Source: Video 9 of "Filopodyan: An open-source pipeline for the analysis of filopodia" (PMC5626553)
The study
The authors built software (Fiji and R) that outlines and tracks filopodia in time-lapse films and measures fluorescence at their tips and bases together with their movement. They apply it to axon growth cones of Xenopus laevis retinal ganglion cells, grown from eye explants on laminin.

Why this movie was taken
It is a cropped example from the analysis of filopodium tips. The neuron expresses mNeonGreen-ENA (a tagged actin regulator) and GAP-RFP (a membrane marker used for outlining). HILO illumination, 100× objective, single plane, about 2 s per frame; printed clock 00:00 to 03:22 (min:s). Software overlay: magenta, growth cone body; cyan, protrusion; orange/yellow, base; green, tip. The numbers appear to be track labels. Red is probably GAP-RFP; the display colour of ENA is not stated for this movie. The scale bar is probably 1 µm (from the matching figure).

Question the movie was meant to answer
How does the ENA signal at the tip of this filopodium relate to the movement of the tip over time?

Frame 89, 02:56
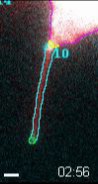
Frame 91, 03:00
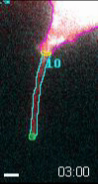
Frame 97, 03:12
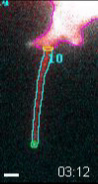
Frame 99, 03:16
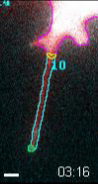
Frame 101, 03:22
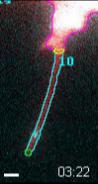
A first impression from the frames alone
A probable ENA focus sharpens at a nearly fixed place on the shaft as the tip goes dark and moves on. A pale patch about 0.8 µm behind the tip at 03:14 is 1.1 µm behind at 03:16 and becomes a bright focus by 03:22. Its position over the substrate hardly changes, so it is neither carried forward with the tip nor visibly swept back. Membrane marker there hardly changes, and the tip loses its pale signal by 03:18. Ena/VASP proteins are known to localise at adhesions as well as at barbed ends. Inference: part of the tip complex may have been left behind, or ENA may be gathering at a new shaft adhesion or branch site. Crowding by outline lines is a caveat, and the movie ends there.

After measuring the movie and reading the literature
ENA builds up just behind a filopodium tip
At the end of the movie, the actin regulator ENA builds up over a few seconds at a nearly fixed spot on the shaft of one nerve growth-cone filopodium, about 1 µm behind its tip, while the tip moves on and dims; why it gathers there is untested.

First, what speaks against a strong reading. No adhesion or actin marker was imaged, so adhesion is untested. If ENA were simply left where a tip had paused, other pauses should leave a focus too: 1 of 6 slow-or-paused episodes did (1 of 5 here, 0 of 1 in Video 8).

Ena/VASP proteins sit at filopodium tips and help actin filaments grow. The source paper asks whether tip ENA predicts tip movement. The observation here concerns ENA just behind the tip, and it is real. Measured between the outlines, shaft ENA stays at or below 60 grey levels in 1441 control windows; in frames 98-101 it is 70, 81, 78 and 117 at one place. The outline is not narrower there, although line and spot merge in the last frame. Red membrane signal rises too, by about 25% at the spot and 45% distally, so a focus change may contribute; ENA excess triples.

The spot hardly moves, -6 ± 10 nm/s, while the tip advances. Slow rearward flow remains possible. Tip ENA drops between frames 99 and 100, in line with the authors' trace (Fig. 5G), but similar dark readings are common earlier. The spot was already rising when the tip was brightest, which does not suit a single detachment.

A comparable patch occurs in Video 8, the same protein. It rises after the tip has passed and stalled, at a place that was dark for at least ten seconds, and drifts only about 4 nm/s. So it was gathered there rather than dropped. It arises during a stall, whereas the present one arises during extension, so the two may differ in cause. The shaft also seems to hinge near the spot in the last frames, but the estimates range over almost 1 µm and carry little weight.

I conclude that ENA can gather at slow-moving places on the distal shaft: two filopodia, in 1 of 1 other ENA movie opened. Whether it binds a new substrate contact (about 35%) or comes from the tip complex (about 30%) cannot be told.

The paper pictures such patches in Figs. 5C and 5F, and VASP puncta in Fig. 6, without discussing them in the passages I found; Fig. S4 holds statistics only. PMC11006392, from the same lab, reports Ena shaft puncta and the drop in tip Ena after re-extension. What is left is the live growth of the focus and the caution that tip-only measurement misses this pool. That makes it a new case of a known kind, of modest interest.

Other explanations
(a) Tip complex splits or sheds ENA rearward: about 30%. For: tip dims as the spot peaks, here and in Video 8 (tip 245 to 152 in frames 16-28). Against: the spot or patch begins while the tip is bright in both, and in Video 8 no streak links tip to patch by eye. Rearward flow up to about 37 nm/s is not excluded here.
(b) Left behind at the pause site: about 10%. For: the tip circle stood at rows 135.4-137.9 in frames 90-94, 0.2-0.3 µm from the spot. Against: 5 of 6 such episodes leave nothing, and no spot stands out there until frame 98.
(c) ENA travelling along the shaft and stopping: about 8%. For: one tipward streak in Video 8, by eye. Against: no streak leads to this spot.
(d) Focus or height: about 15% as main cause. For: red rises 25% at the spot and 45% distally. Against: ENA rises threefold and locally.
(e) Overlay, compression or noise: about 2%.
(f) New branch: untestable; none by the last frame.
These overlap with the best explanation, so they do not sum to 100%.

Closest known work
NEAREST: PMC11006392 (opened, passages), same lab and cells. Ena and TOCA-1 form distinct puncta on filopodium bases, shafts and tips, and tip Ena peaks just before re-extension, then drops. Same: shaft puncta and tip time course. Left as new: live growth of a slow shaft focus about 1 µm behind the tip, seen in two filopodia (this one and Video 8), though the second is already pictured in Fig. 5C.
PMC4167701 (opened, passages): fibroblast integrin shaft adhesions, some begun at tips; distal segments bend at them; VASP named as a component. Differs: integrin marker, minutes, fibronectin.
PMC5651867 (opened, passages): myosin X filopodia extend again at a new angle; vinculin and Arp2/3 gather where direction changes. COS7, not Ena.
PMC6345628 (opened, passages): static map, VASP mainly at tips.
PMC3012734 (opened, passages): growth-cone filopodia swing; no VASP data in the passages read.
Cheng and Mullins 2020 (VASP-lamellipodin tip complexes): seen only as cited; my search did not return it, so untested.

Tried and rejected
Overlay crossing and repeated frames in 88-101 (differences 9.7-15.5): rejected. Focus dropped at the former pause site as a rule: rejected, 1 of 6 (two of the five episodes here were slow advance rather than true stops, and one window of 70 in frame 54 was a single frame near the moving tip and base). Video 8 patch as something left at the first tip position: my first draft used this; withdrawn, because that position stays dark for frames 5-15. Precise hinge at the spot: not supported, rows 133.9-147.5. Video 10 kymograph failed, as tracking and path did not follow the filopodia. In Video 8, frames 72-82 have the growth cone too close for shaft values to be used.

